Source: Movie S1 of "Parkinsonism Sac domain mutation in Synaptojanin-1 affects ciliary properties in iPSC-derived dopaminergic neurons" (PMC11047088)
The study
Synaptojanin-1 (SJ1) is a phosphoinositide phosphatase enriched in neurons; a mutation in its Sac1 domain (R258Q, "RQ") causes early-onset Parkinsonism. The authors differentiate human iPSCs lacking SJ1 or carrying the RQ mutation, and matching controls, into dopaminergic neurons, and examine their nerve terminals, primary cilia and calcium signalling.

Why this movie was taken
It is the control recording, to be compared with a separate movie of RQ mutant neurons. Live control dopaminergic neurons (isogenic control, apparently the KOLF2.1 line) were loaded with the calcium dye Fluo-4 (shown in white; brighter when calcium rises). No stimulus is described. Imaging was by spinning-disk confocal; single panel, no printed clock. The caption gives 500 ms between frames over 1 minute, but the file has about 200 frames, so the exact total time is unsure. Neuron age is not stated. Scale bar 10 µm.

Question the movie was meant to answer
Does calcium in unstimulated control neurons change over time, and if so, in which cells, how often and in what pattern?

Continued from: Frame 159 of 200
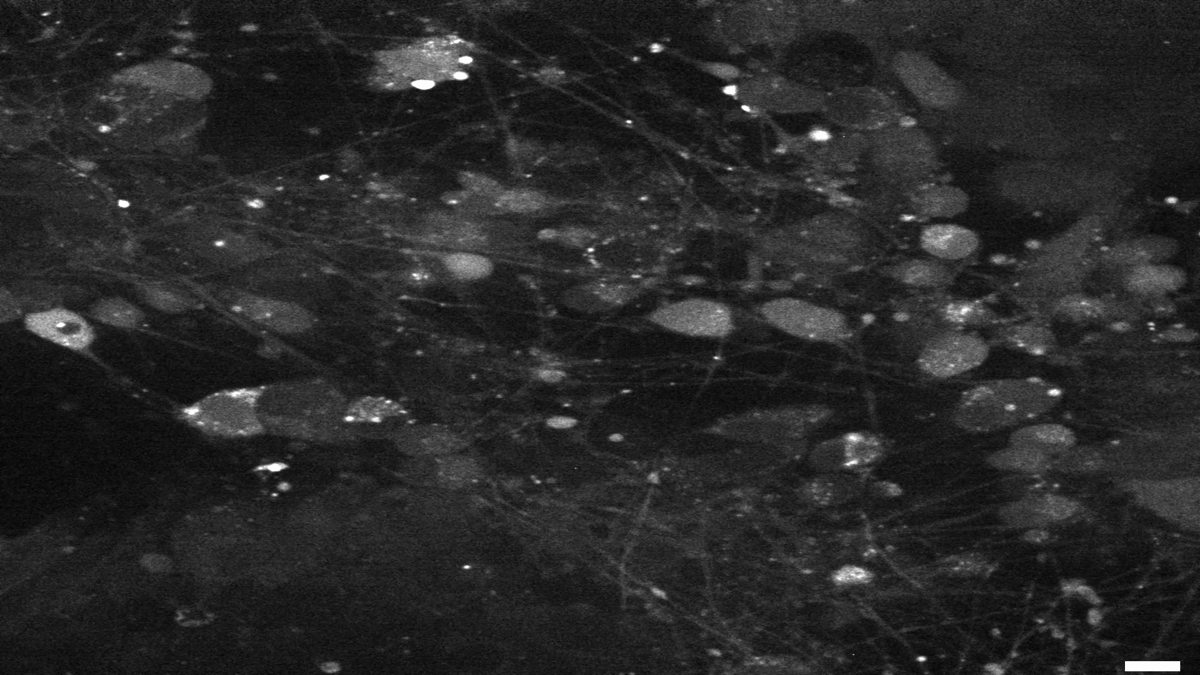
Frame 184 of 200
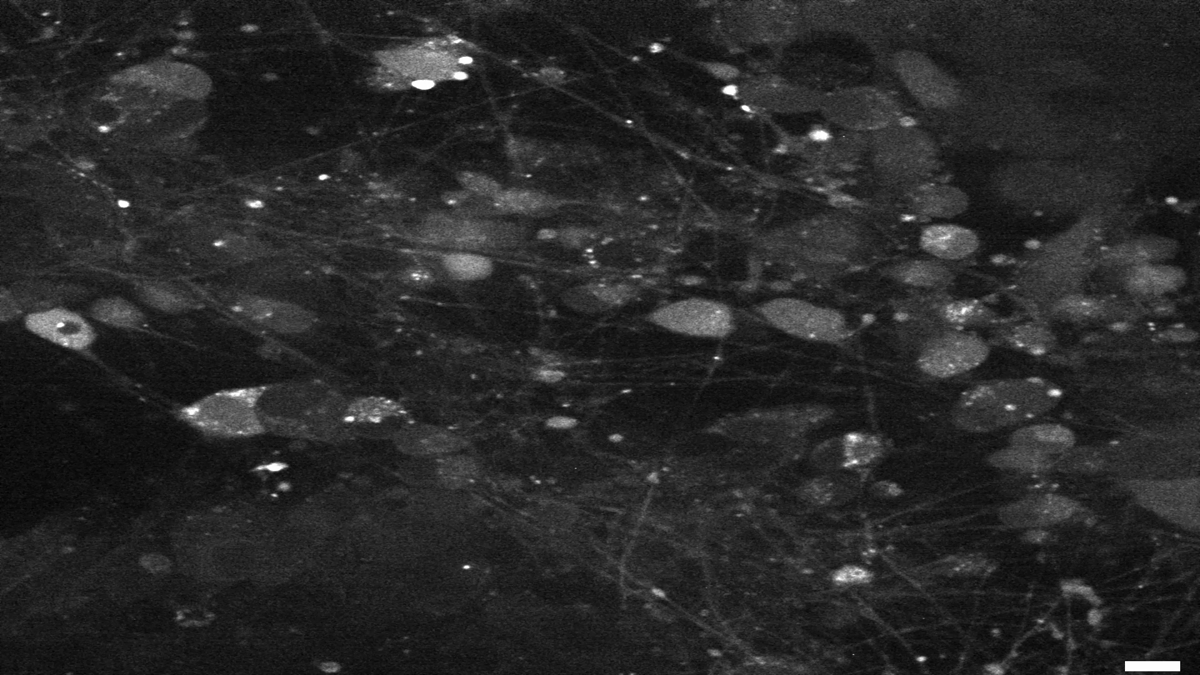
One control cell left of centre makes a prolonged calcium rise while others keep firing briefly. The elongated soma directly above the bright oval cell gains about 20% between frames 165 and 169, stays there until about 174 and then declines slowly, still partly raised at 184. This is the same cell that began the recording bright and lost its signal over the first 35 frames, so long elevations seem characteristic of it. The oval cell pressed against it stays steady, so the rise is confined to one cell and a focus shift is unlikely. Its decay constant, about 24 frames (7-12 s), is several times longer than in most active somata. Sustained low-rate spiking or ER release could cause this, and a progenitor or glial cell is possible, because Fluo-4 does not report identity.

At the right edge, the pair's upper soma fires at about 160 and 168, and the blurred soma below joins at 168, repeating their earlier pairing. The upper-edge soma fires at 160-161, the brightest central-left soma near 163, and the oval speckled soma at upper right pulses near 165 and 174. The long neurite and the right-hand stack show no clear new event.

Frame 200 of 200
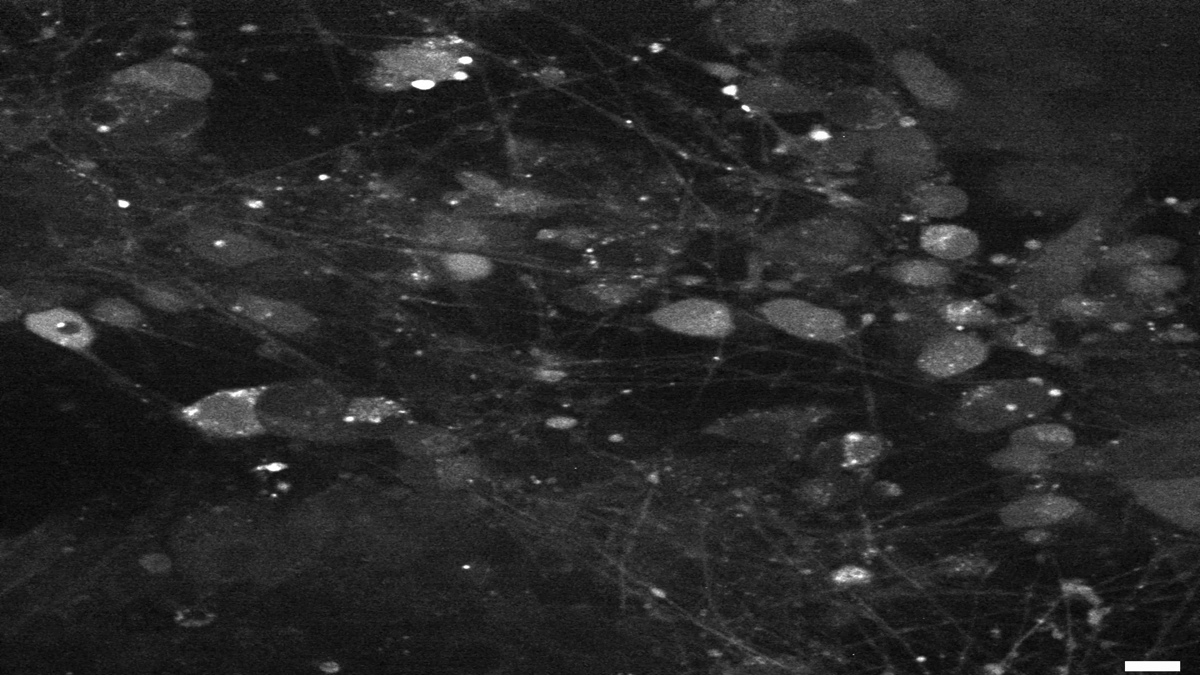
Several control neurons fire as the recording ends, some nearly together. The soma just below the bright streaked one in the upper-right cluster fills at 190-192 and is still partly raised at 200, while the streaked cell hardly changes; this repeats its event near 85, about 105 frames (32-52 s) earlier. The upper-edge soma fires at 195. Then, within about two frames of 197, the lowest right-hand soma, the strongly speckled soma and, weakly, the dim soma below the central-left cluster all rise. The lowest soma was last active near 118, so its four events, near 24, 87, 118 and 197, are irregular. Intermittent spiking with calcium entry is the likely cause, though ER release may contribute. A dim soma on the left brightens at 199, its time course cut off.

The elongated soma above the bright oval cell keeps losing signal, so its rise was a long transient.

Control calcium therefore changes without a stimulus in many cells, each on its own schedule, from one event to frequent pulses. Some onsets cluster, and some cells pair repeatedly, but no network-wide burst occurs. Synaptic coupling and neuronal identity remain untested here.

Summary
Resting neurons keep cytosolic calcium low with pumps, exchangers and organelle uptake. Spikes let calcium in through voltage-gated channels, and the ER can add more. Frames are 0.3-0.5 s apart, because the total duration is uncertain. At least 20 control somata showed transients, typically rising in 1-4 frames and decaying with constants of about 5-10 frames, probably spike bursts. The dim soma below the central-left cluster fired nine times: near 3, 32, 62 and 87, then less regularly and more weakly. The lowest right-hand soma fired near 24, 87, 118 and 197. The long upper neurite, with a short process and spindle-shaped soma, lit near 11, 38 and 89, along 80 µm within one frame, too fast for diffusion. The oval speckled soma at upper right pulsed at least 17 times. Looser groups rose near 10-13, 42-46 and 76-80, sharing several right-hand cells. One elongated soma left of centre lost an initial elevation by 35 and rose again at 165-169, recovering slowly. Among 18 followed somata, onsets fell from 33 in the first quarter to 12 in the last; dye loss may contribute.

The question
Yes: calcium changes without a described stimulus, in many somata and several neurites. Rates differ widely, from one event to about 10 (upper-edge soma) or 17 and more (oval upper-right soma, typically every 10 frames or 3-5 s). For comparison, about 20% of human stem-cell-derived midbrain neurons showed 3-5 transients per minute in other work [PMC4379917]. The pattern is mostly asynchronous, and touching somata usually fire separately. Onsets nevertheless bunch more than randomly shifted trains would (p about 0.01), without a network-wide burst. Frames 4, 12, 25, 37, 45, 79, 88, 145, 169 and 197 show this best.

The movie answers that activity occurs and in what pattern, but rates only within the timing uncertainty. It does not identify the cells or the calcium source. The mutant recording shows far fewer rises, but one field each and different display scaling cannot establish the effect of RQ.

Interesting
Recovery differs: decay constants are 5-6 frames in the dim soma below the central-left cluster, 8-9 in the lowest right-hand soma, and about 24 in the elongated soma. I am confident of the difference, unsure whether firing, buffering or extrusion causes it. Patch recording with imaging, then tyrosine hydroxylase and calbindin staining, would test this.

The long neurite, process and spindle-shaped soma form a continuous line and share every event, so one branched neuron is likely (high confidence). Dye-filling would confirm it; tetrodotoxin would test spikes.

The right-edge upper soma and the blurred soma below it fired within a frame of each other in four of the latter's five events. Shared input is plausible, with moderate confidence; glutamate-receptor blockers would test it.

A broad, dim, out-of-focus patch low on the left pulses about every 6 frames, its two lobes in step. It may be one cell or a coupled pair; deeper focus and a gap-junction blocker would separate these.

